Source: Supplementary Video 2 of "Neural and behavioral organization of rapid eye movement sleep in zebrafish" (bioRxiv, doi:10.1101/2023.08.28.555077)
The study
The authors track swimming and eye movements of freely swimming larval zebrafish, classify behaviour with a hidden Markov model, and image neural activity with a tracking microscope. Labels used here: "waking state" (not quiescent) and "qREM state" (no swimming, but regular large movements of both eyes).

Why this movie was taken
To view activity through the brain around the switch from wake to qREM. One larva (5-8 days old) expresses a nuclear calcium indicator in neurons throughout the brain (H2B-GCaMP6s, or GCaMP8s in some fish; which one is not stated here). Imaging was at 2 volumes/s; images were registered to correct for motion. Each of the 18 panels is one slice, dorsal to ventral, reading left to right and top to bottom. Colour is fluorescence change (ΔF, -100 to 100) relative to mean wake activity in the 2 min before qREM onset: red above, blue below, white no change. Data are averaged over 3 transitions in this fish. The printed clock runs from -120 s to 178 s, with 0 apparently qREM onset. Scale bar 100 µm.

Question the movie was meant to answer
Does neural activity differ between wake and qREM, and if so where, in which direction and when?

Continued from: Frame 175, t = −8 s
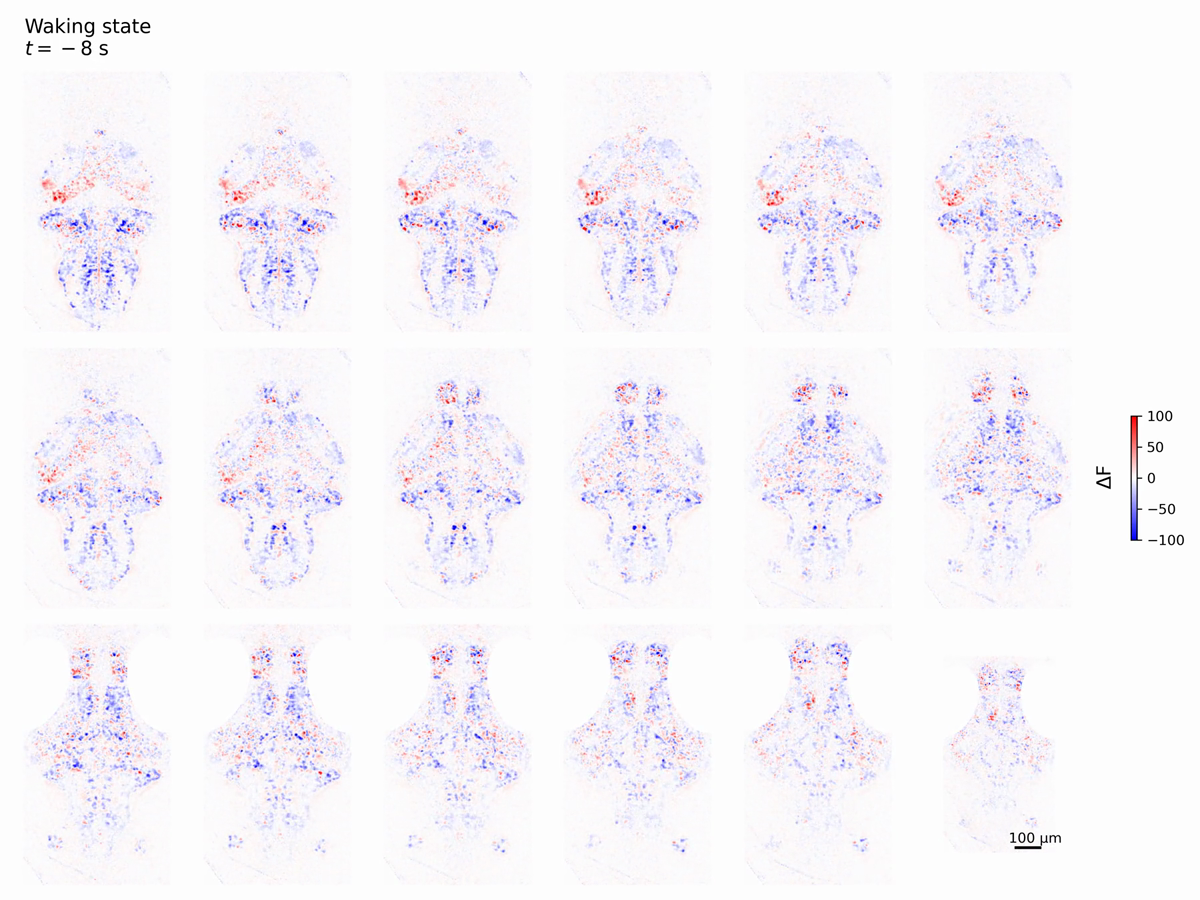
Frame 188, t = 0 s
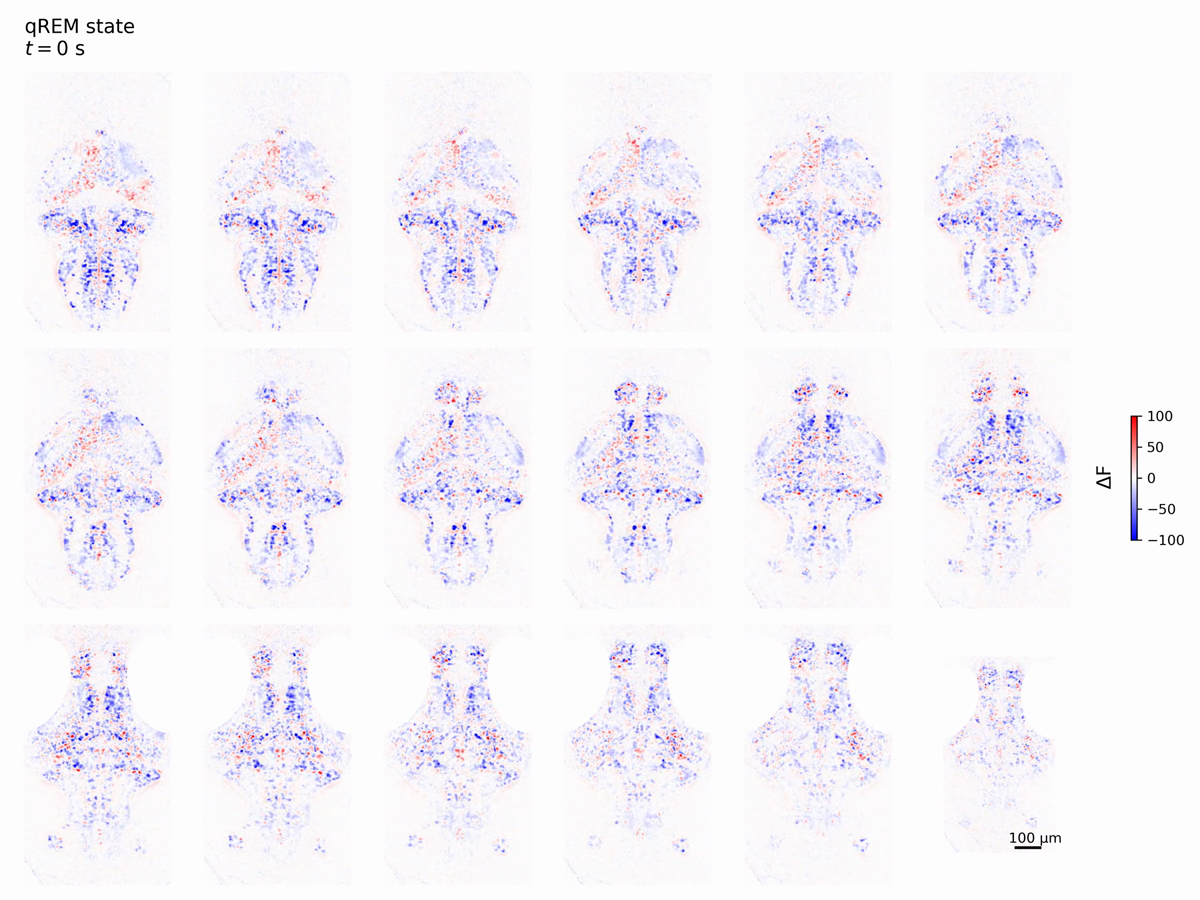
The larva enters qREM, labelled from −2 s, with its motor regions already quiet, and the quiet deepens across the change in label rather than beginning there. Cerebellar and hindbrain neurons stay low on both sides, telencephalon sinks further, and the matched medial hindbrain pair is very dim. Wake's restart does not come, which favours a state change, though a long pause is still possible. Loss of swim drive and arousal, followed by slow calcium decay, could explain this gradual fall without active inhibition.

Hindbrain midline cells keep rising as their neighbours fall. The caudal midline group strengthens steadily and the deep cluster near the isthmus, at its wake mean 8 s ago, is now clearly above it, so the brain is changing which neurons fire and is not uniformly silenced.

The tectum redistributes its activity. On one side the caudolateral nuclei fade as a rostromedial strip brightens from about −4 s, while the opposite rostral tectum falls diffusely and its caudal margin rises weakly. With swimming probably stopped, a gaze shift could be moving the image across the retina, though eye position is not shown.

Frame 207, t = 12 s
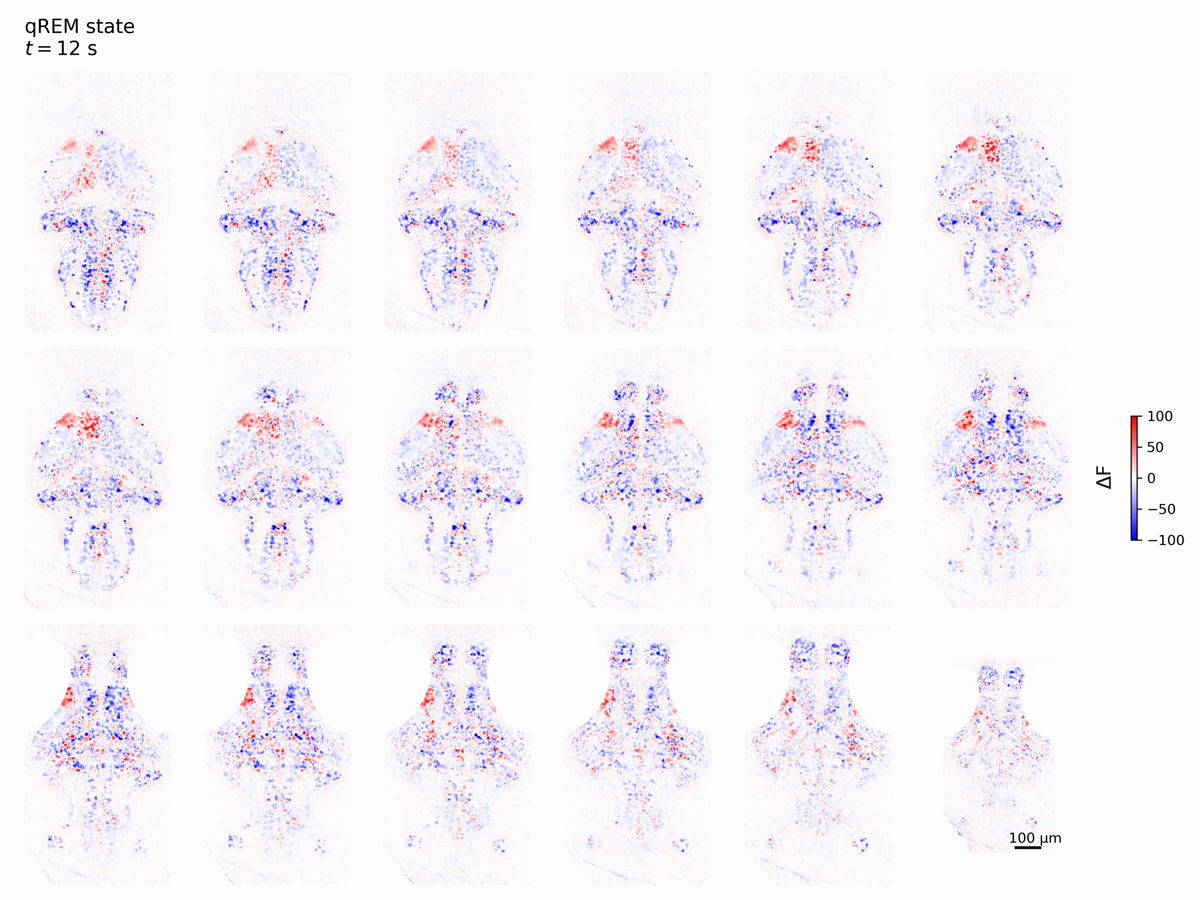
The larva's motor regions stay quiet while its visual system still responds strongly, so qREM here is not a general loss of activity. Cerebellar neurons and hindbrain columns remain below their wake mean, now for about 26 s, which outlasts the earlier pauses and strengthens the case for a state change. The midline hindbrain groups finish their rise by about 6 to 8 s and hold steady, so they mark the new state and not one event within it.

Tectal activity first fades, then by 10 s a rostral patch on one side begins to brighten. By 12 s this diffuse patch, probably retinal input to neuropil, is strong along with the neighbouring rostromedial nuclei. The rise continues ventrally down that side's lateral margin, probably optic tract, pretectum or thalamus, and appears weakly on the other side. Cerebellum, hindbrain and telencephalon lift slightly at the same moment without reaching their wake mean, which suggests a brief arousal accompanying the visual event. A large eye movement could have swept contrast across the frontal visual field, though eye position is not shown. Rotation of the eye beside the brain could also alter light reaching these margins, but the responding tectal nuclei favour real activity.

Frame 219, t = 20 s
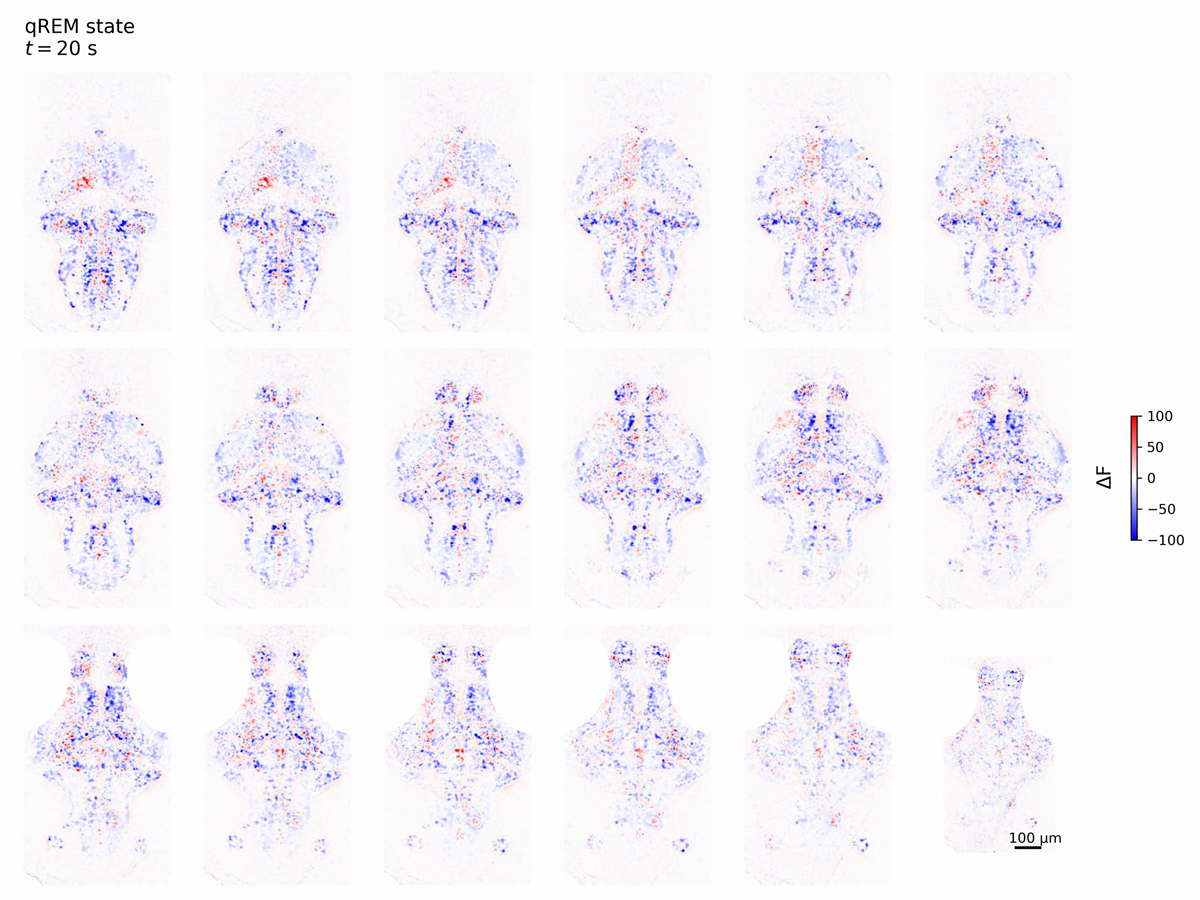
The visual response passes through the tectum and ends, and motor circuits settle back, so qREM now looks like sustained motor quiet with brief events on top. Diffuse rostral activity, with its ventrolateral extension, weakens first, and the rostromedial nuclei still glow at 18 s, as slow nuclear calcium would predict after retinal input stops. The slight lift in cerebellum, hindbrain and telencephalon also subsides over these seconds. Lateral tectum then dims diffusely on both sides, probably from reduced visual drive or a gaze shift.

By 20 s a compact group in the same tectum's caudomedial layer brightens, and medial anterior hindbrain on that side rises part of the way towards its wake mean while the other side sinks. A gaze shift could explain both, but tectal assemblies also fire without retinal input in other work [PMC6021757].

Motor regions, telencephalon and the matched medial hindbrain pair remain low, now about 34 s after the decline. Against this, the deep midline cluster stays active. Its place near the isthmus fits superior (dorsal) raphe, whose activity rises when larvae stop swimming in other work [PMC13384494], but interpeduncular nucleus or midline oculomotor cells cannot be excluded from these slices.

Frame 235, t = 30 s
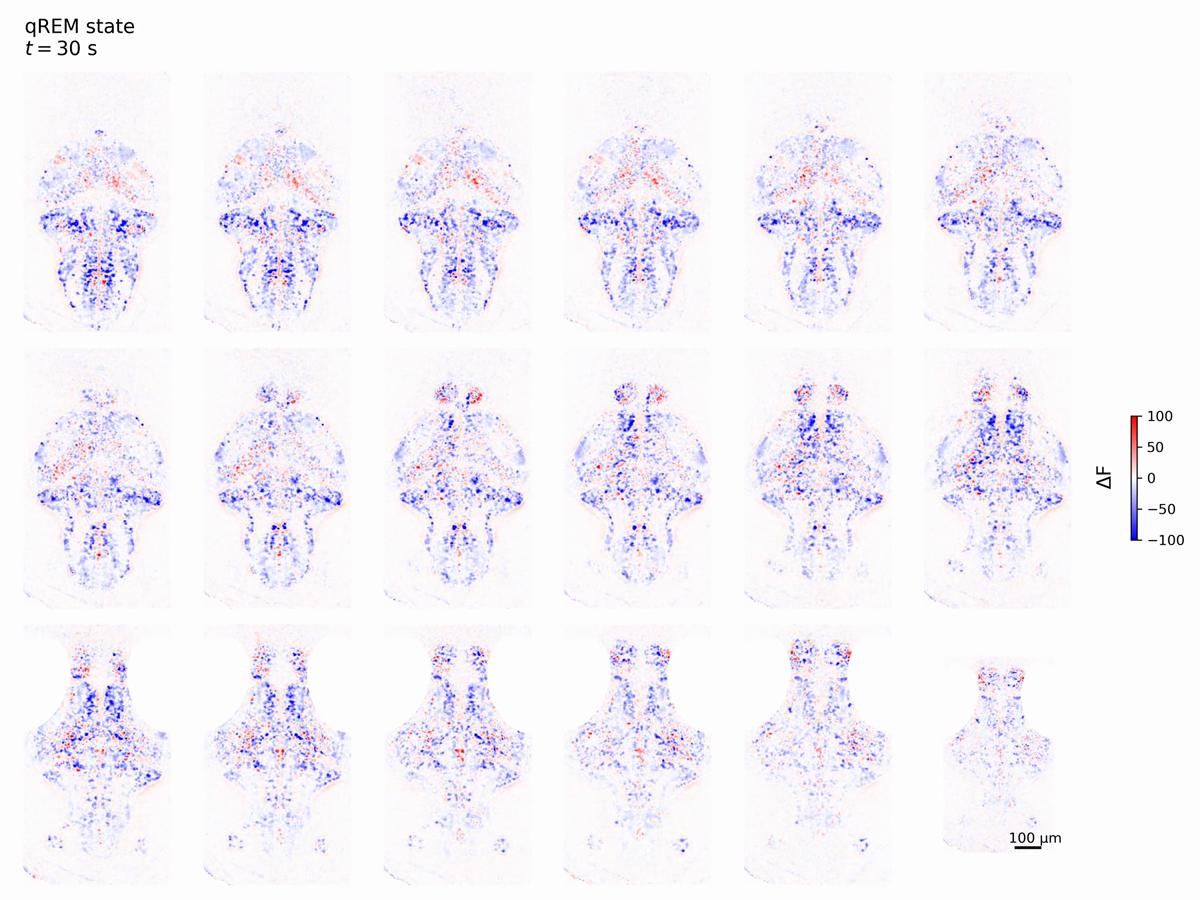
The larva's tecta take turns responding while its motor circuits stay silent, so visual circuits remain reachable in a still animal. The caudomedial group fades by about 24 s as a diffuse rostrolateral patch appears in the same tectum. By 26 s a similar patch rises in the opposite tectum with nearby nuclei, peaks near 28 s and is largely gone by 30 s, leaving nuclei active along the caudomedial cell layer. That outlasting fits brief retinal input followed by slow nuclear calcium decay. A gaze shift sweeping contrast across both retinas could explain the switch. However, in another qREM recording from the study both eyes step together about every 3 s, so these sparser responses cannot follow every eye movement. The two sides may also come from different transitions in the average, and spontaneous assemblies remain possible.

Cerebellum, hindbrain columns and telencephalon stay low and sink slightly further, now about 44 s after the decline, so an ordinary pause looks less likely. The deep midline hindbrain cluster remains active. One rostral, probably olfactory, cluster rises from about 26 s, perhaps responding to odour or internal drive.

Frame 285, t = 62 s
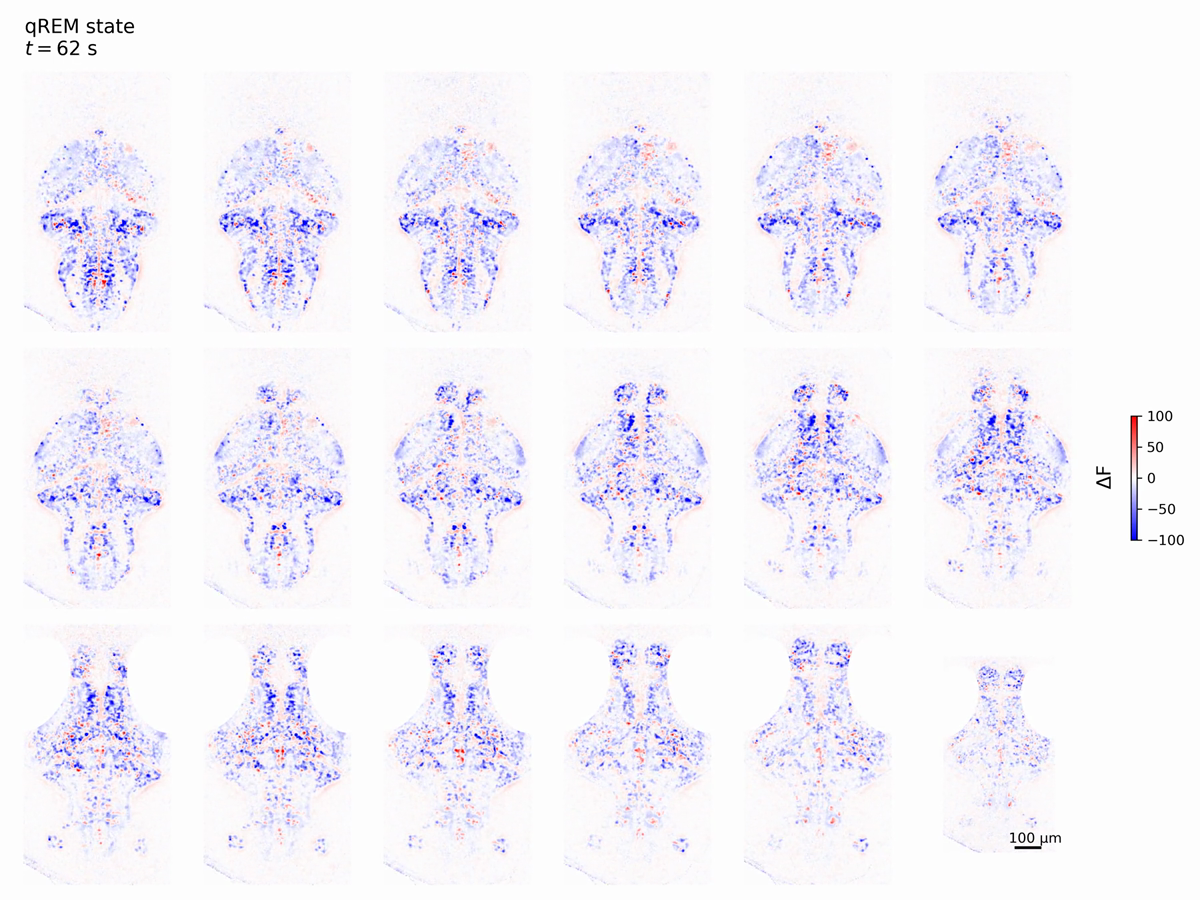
The larva settles into qREM as a sustained, region-specific state: motor circuits and telencephalon stay below their wake mean for about 76 s, far longer than any earlier pause. Their decline levels off at about 40 s, and the deep midline hindbrain cluster strengthens to its highest near 50 s and stays active. A floor in one set of cells with a rise in another argues against simple bleaching, and probably reflects lost swim drive with a distinct population still firing.

The tectum becomes quieter between responses. Its caudomedial activity fades by 40 s, a small caudolateral group on one side follows near 46 s, and by 50 s most of the tectum is slightly low, including the lateral neuropil. A still animal generates less image motion, which could explain this. By 56 s rostromedial nuclei and a diffuse rostral patch rise again on that side, and part of this response persists at 62 s, fitting renewed visual input after a gaze shift, though spontaneous assemblies remain possible. The olfactory rise has faded, so it was transient rather than a feature of qREM.

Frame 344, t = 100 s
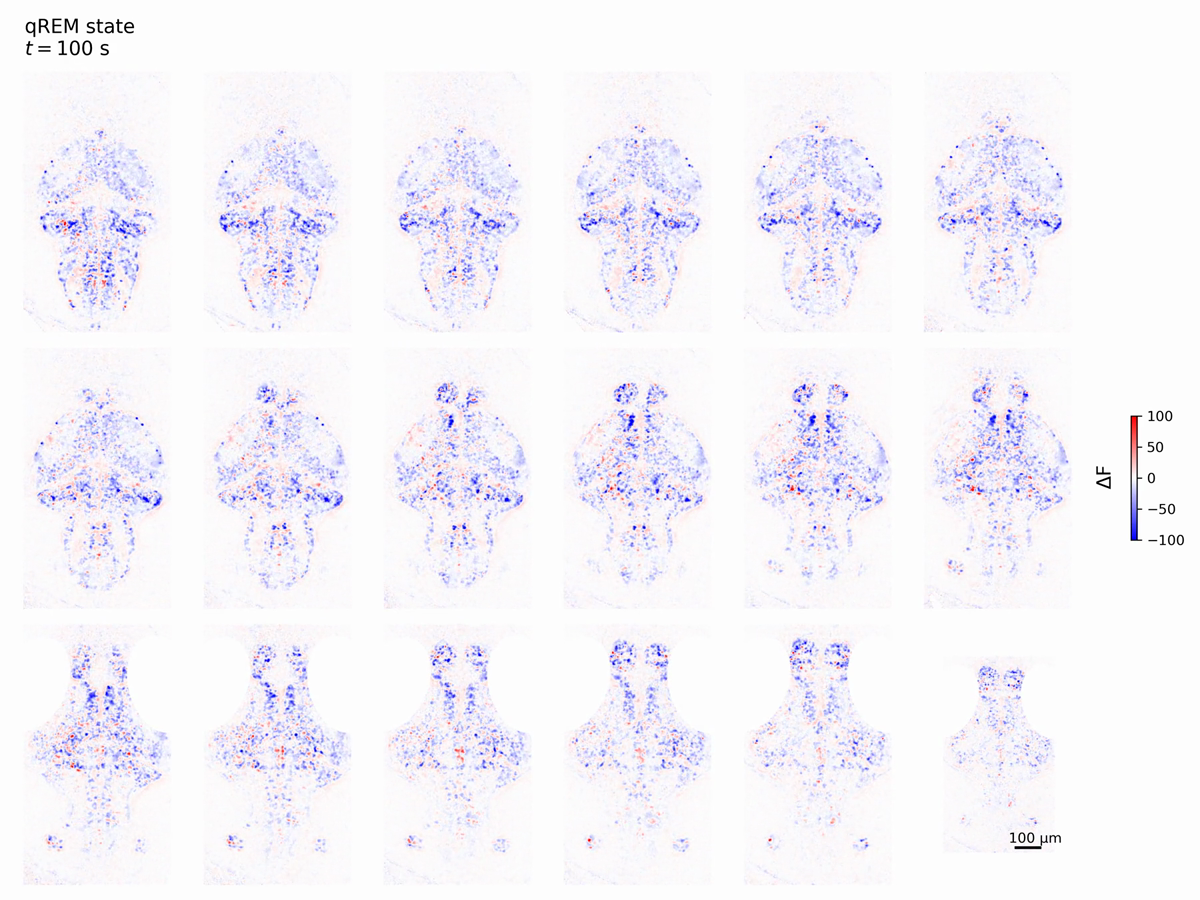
The larva keeps its motor circuits quiet for most of this interval, then they partly recover. Cerebellum, hindbrain columns and telencephalon stay low through 96 s and then rise within about 4 s, regaining very roughly a third of their loss by 100 s without reaching the wake mean. The matched medial hindbrain pair also recovers partly, and the midline hindbrain groups weaken by about a fifth at the same time. Losses and gains shrink together, as expected if one of the three averaged episodes lightens or ends, or if the larva briefly arouses in several. Simple blur would not brighten the dim nuclei in this way.

The tecta again respond in episodes. One side's rostral activity fades by 68 s, rostral tectum responds on both sides at 72 to 74 s, and both quieten by 80 s. Rostral nuclei rise at 86 s, then a strong rostral band crosses both tecta at 90 to 92 s, extends ventrally on one side, and is gone by 96 s, just before the motor recovery. Large eye movements sweeping contrast through frontal vision fit this, though light altered by eye rotation may contribute at the margin.

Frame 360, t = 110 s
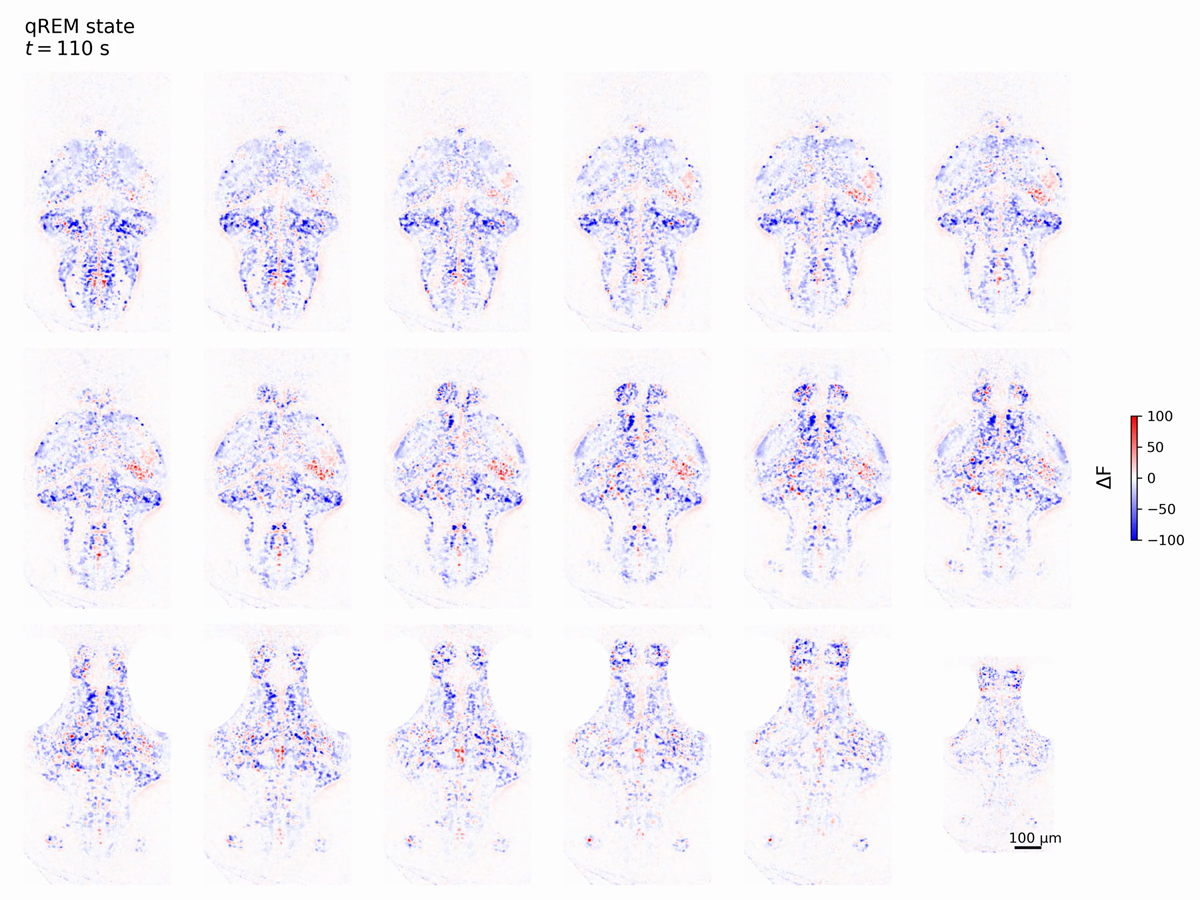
The larva falls back into motor silence, so the partial recovery at 100 s was a brief lightening and not a lasting exit from qREM. Cerebellum, hindbrain columns and telencephalon sink again over about 4-6 s and are clearly low on both sides by 106 s. This gradual fall fits nuclear calcium decaying after a short burst of arousal or motor drive, though a change in one of the three averaged episodes could do the same. The midline hindbrain groups, deep and caudal, regain what they lost during the lightening, so they again move opposite to the motor regions, as they did around swim bouts in wake.

Both tecta are quiet until one responds caudolaterally: a diffuse patch and adjacent nuclei appear by 108 s, and the nuclei strengthen by 110 s. Unlike the rostral band at 92 s, this site maps more rearward visual space in other work, so a gaze shift may have moved contrast there for the opposite eye. Its compact, one-sided form also fits a spontaneous assembly.

